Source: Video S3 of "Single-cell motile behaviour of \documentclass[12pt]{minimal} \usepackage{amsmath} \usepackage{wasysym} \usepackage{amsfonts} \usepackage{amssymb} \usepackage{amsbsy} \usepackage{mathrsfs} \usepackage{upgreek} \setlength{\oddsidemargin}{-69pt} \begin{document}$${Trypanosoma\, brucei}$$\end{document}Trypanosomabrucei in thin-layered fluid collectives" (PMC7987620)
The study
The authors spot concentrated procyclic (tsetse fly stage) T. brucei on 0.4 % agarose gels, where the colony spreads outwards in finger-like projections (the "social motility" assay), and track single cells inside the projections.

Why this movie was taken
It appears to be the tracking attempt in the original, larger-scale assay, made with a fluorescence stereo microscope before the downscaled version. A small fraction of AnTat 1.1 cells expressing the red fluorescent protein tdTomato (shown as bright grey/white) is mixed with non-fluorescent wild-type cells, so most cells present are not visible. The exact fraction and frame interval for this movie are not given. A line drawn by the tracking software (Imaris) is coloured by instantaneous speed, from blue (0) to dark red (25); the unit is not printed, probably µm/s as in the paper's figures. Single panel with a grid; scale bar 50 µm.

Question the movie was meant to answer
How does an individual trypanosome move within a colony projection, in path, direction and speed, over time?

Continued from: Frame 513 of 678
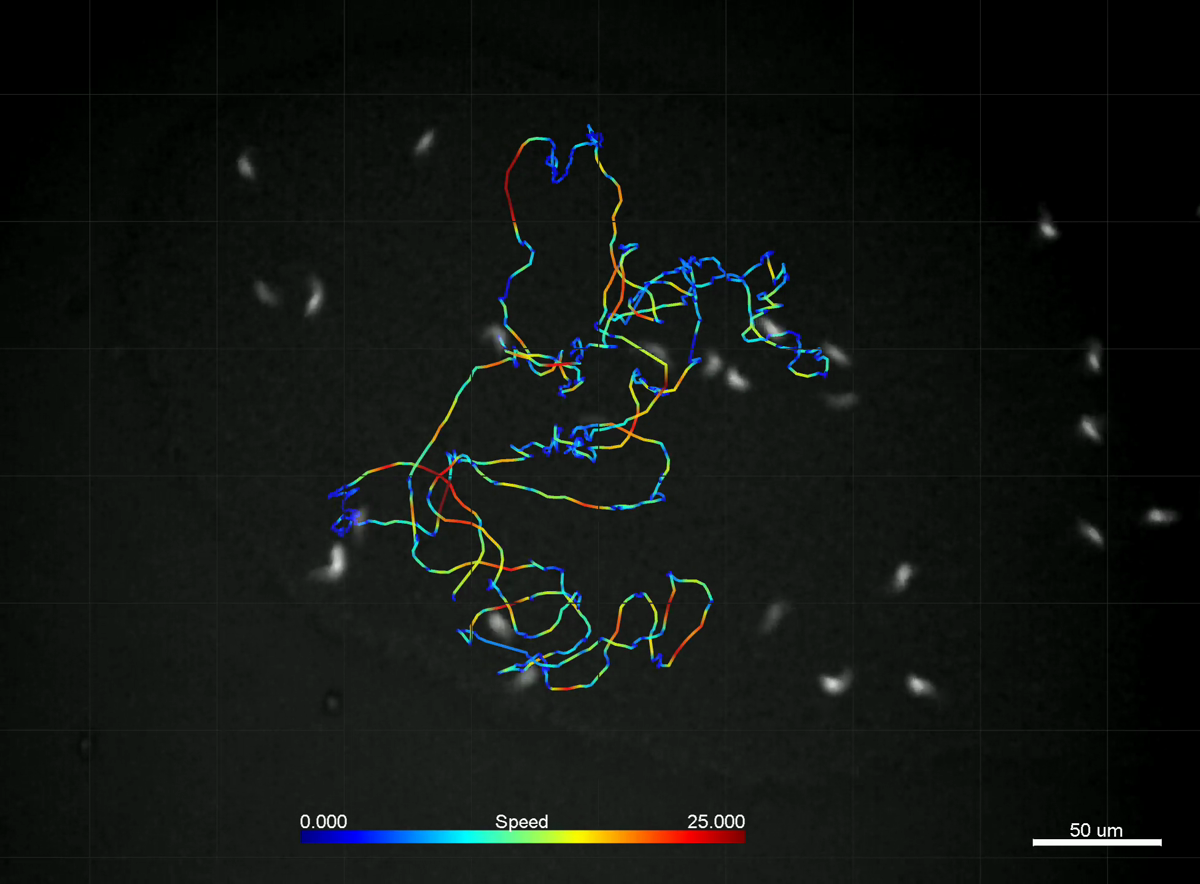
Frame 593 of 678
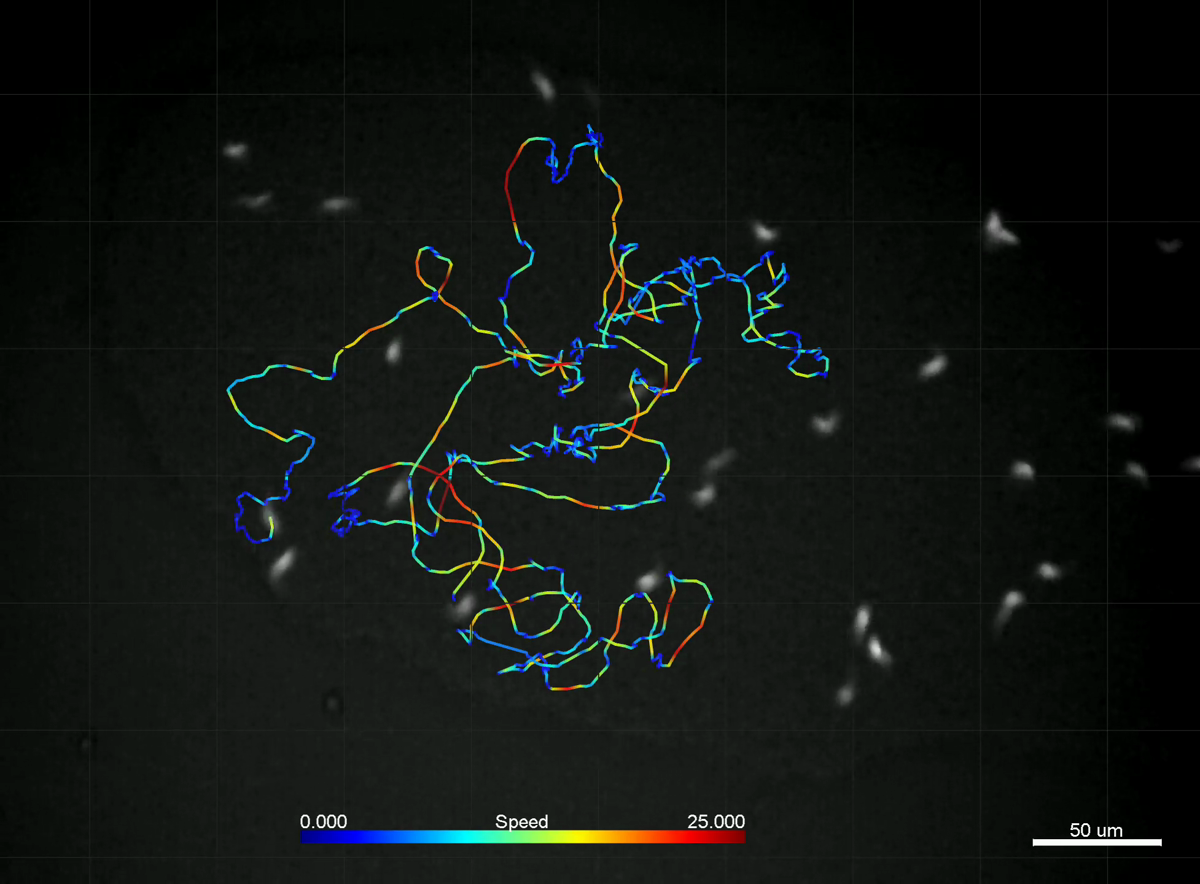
The tracked trypanosome makes one of its most persistent excursions, then stalls farther out on the left flank than it has been before. It covers about 200 µm of path in the first 25–30 frames, including a tight, fast loop that does not stop its outward progress. Sustained tip-to-base beating probably powers this run, while body bending or unseen neighbours turn it. A labelled cell overlaps it briefly just after the loop, so a swap is possible there. It then slows sharply, circling for about 40–50 frames within some 30–40 µm, mostly near zero speed. The whole interval gives roughly 115 µm net for at least 300 µm of path.

The stall lies almost 40 µm outside the first one, yet both sit about 7–20 µm inside the edge, because the fluid edge on this flank has advanced by nearly the same distance since the first stall. Slowing therefore followed the moving edge rather than a fixed place on the agarose. Trapping in thin fluid or crowding behind the edge would fit, though reorienting beats could do the same. A labelled neighbour on the same flank also shifts outward only about 20 µm over the interval. The last segment rises to mid-scale speed, hinting at renewed propulsion, and the neighbour is close enough then to leave some risk of a swap.

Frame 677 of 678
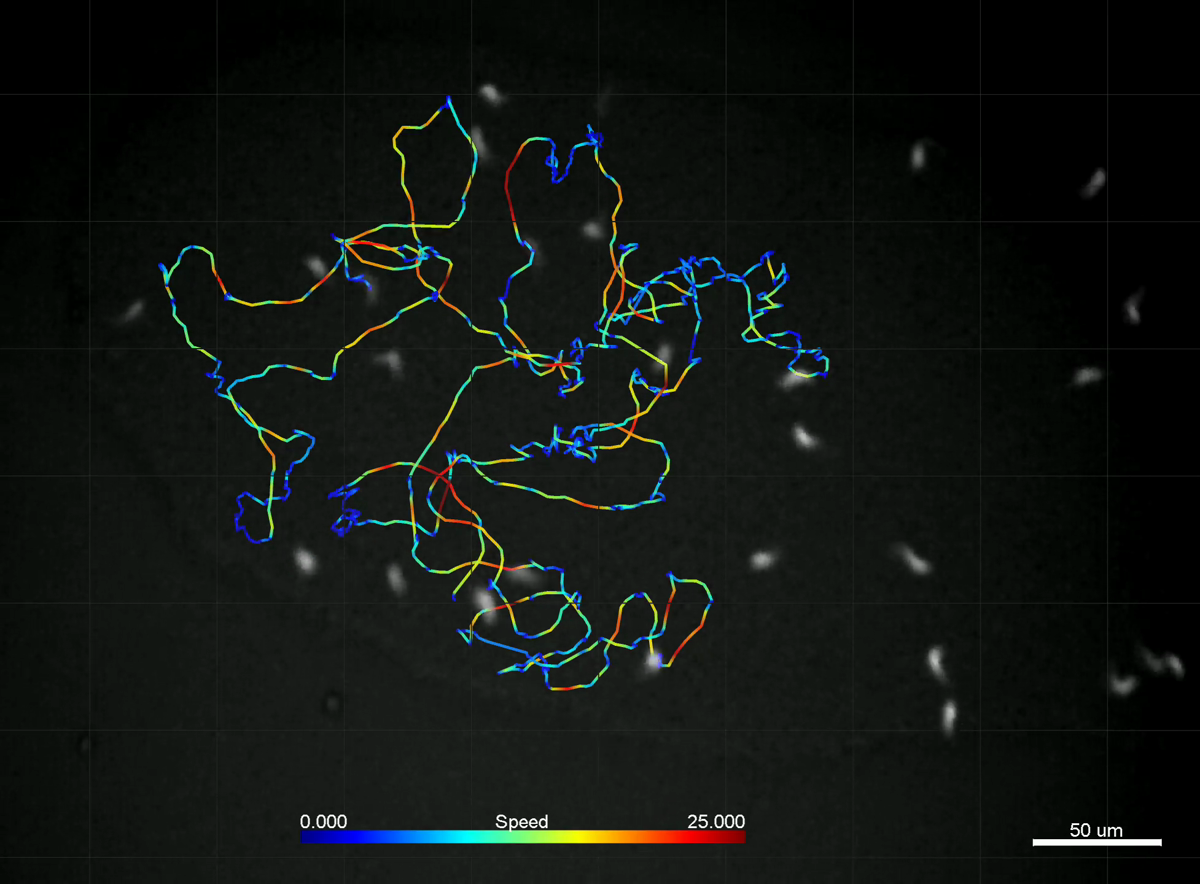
The tracked trypanosome breaks out of its flank stall almost at once and swims vigorously to the end, covering roughly 500 µm for only about 100 µm net. It partly retraces its inbound route at mid-scale speed and hesitates briefly in a small zigzag, where another labelled cell passes close by. It then rounds the far left flank about 25–30 µm behind the edge without stalling, and runs inward near top speed. It overlaps itself in loops around its earlier crossing, makes a long outward-and-back excursion that turns about 30 µm short of the upper edge, then slows. Renewed tip-to-base beating probably ended the stall. A labelled cell remains near the stall site while the track leaves, so whatever slows cells there does not hold all of them equally. Another lies beyond the track's outer limit on that flank, still inside the edge, which has moved on outward.

Two labelled cells overlap at the lower right, then separate, showing contact was temporary.

Across the film, strong propulsion yields wandering within about 260 × 230 µm, with repeated bursts, stalls and reversals. Over the same frames the leading flank of the projection advances by about 80–85 µm while the lower flank barely moves, so the finger grows in one direction although the followed path does not. A labelled cell already lay on the last return leg, so a swap is possible.

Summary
Procyclic trypanosomes swim by beating one attached flagellum. In other work, tip-to-base waves pull the cell forward and reversed beats reorient it (PMC6737910); the flagellum itself is not resolved here. The few tdTomato cells, scattered without common heading, sample a mostly unresolved crowd that fills the layer up to a faint dark edge.

The tracked path alternated between runs, stalls and turns. By frame 87 the cell had run, stalled 7–20 µm inside the edge and escaped inward into a neighbour. The followed cell stalled again about 100 µm inside the projection (87–161), then searched locally with almost no net gain (161–247). An outward run, slow creep against another cell and return followed (247–331). It swam vigorously over about 370 µm in each of the next two intervals, gaining 115 µm net (331–391), then only 35 µm (391–455). It next recrossed old ground (455–513), ran to the left flank and stalled close to the edge, which had moved outward (513–593), then broke out and covered about 500 µm (593–677). Meanwhile the leading flank of the projection advanced by about 80–85 µm. Strong but intermittent propulsion with unstable heading explains the path; beat switching, neighbours and the edge probably all contribute.

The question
The movie answers this partly. The path shows winding runs, mostly at low to mid-scale speed with bursts near 25 (probably µm/s), broken by near-zero stalls, hairpins and loops. It stayed within about 260 × 230 µm and finished only about 120 µm from its start. Frames 87 and 593 show stalling near the edge, 161 stalling far from it, 247 local search, 391 persistent swimming and 677 the whole path. Heading therefore does not persist, although speed often recovers. If the scale is µm/s, distances and speeds together imply roughly 0.8 s per frame, so the film would last about 9–10 minutes. The limits are a single track, unresolved neighbours and, above all, identity: the followed cell overlaps or touches a labelled neighbour near frames 87, 147, 163, 255–280, 407, 477 and 527, and at 87 a swap is quite likely. The long-term path may be stitched from several cells, so its short segments are more secure.

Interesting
1. Labelled cells slow near the edge. Within about 15 µm of it, roughly 80 % of cell steps over two frames are shorter than 3 µm, against about a quarter of steps more than 30 µm inside, and no labelled cell was found clearly beyond it. Thin fluid, surface tension, crowding or alignment at the border could each do this; in a companion movie, cells at a collective's border lie packed side by side and roughly perpendicular to it. Confidence is moderate to high for the slowing, low for its cause. Tracking with cells labelled in two colours, alongside fluid depth, could separate these.

2. The projection grows in one direction while cells inside wander. Its leading flank moves out about 80–85 µm and its lower flank hardly at all; under the timing estimate above this is about 9 µm per minute, against 2.3 µm per minute reported for projections in an earlier study (PMC2813273). Cells need not swim persistently outward for this: a published model lets repeated collisions of wandering cells progressively open the boundary (PMC13489481), though that model also includes chemotaxis. Confidence is high for the advance, low for the mechanism. Relating local edge advance to the number and heading of cells pressing on it would test it.

3. Propulsion and persistence vary separately: frames 331–391 and 391–455 have similar path lengths but roughly threefold different net gain. Steering may be regulated apart from beating power, or this may be chance or a swap at the contact near 407. Confidence is low to moderate, given one track. Fast imaging of a labelled flagellum could match beat direction to turns.

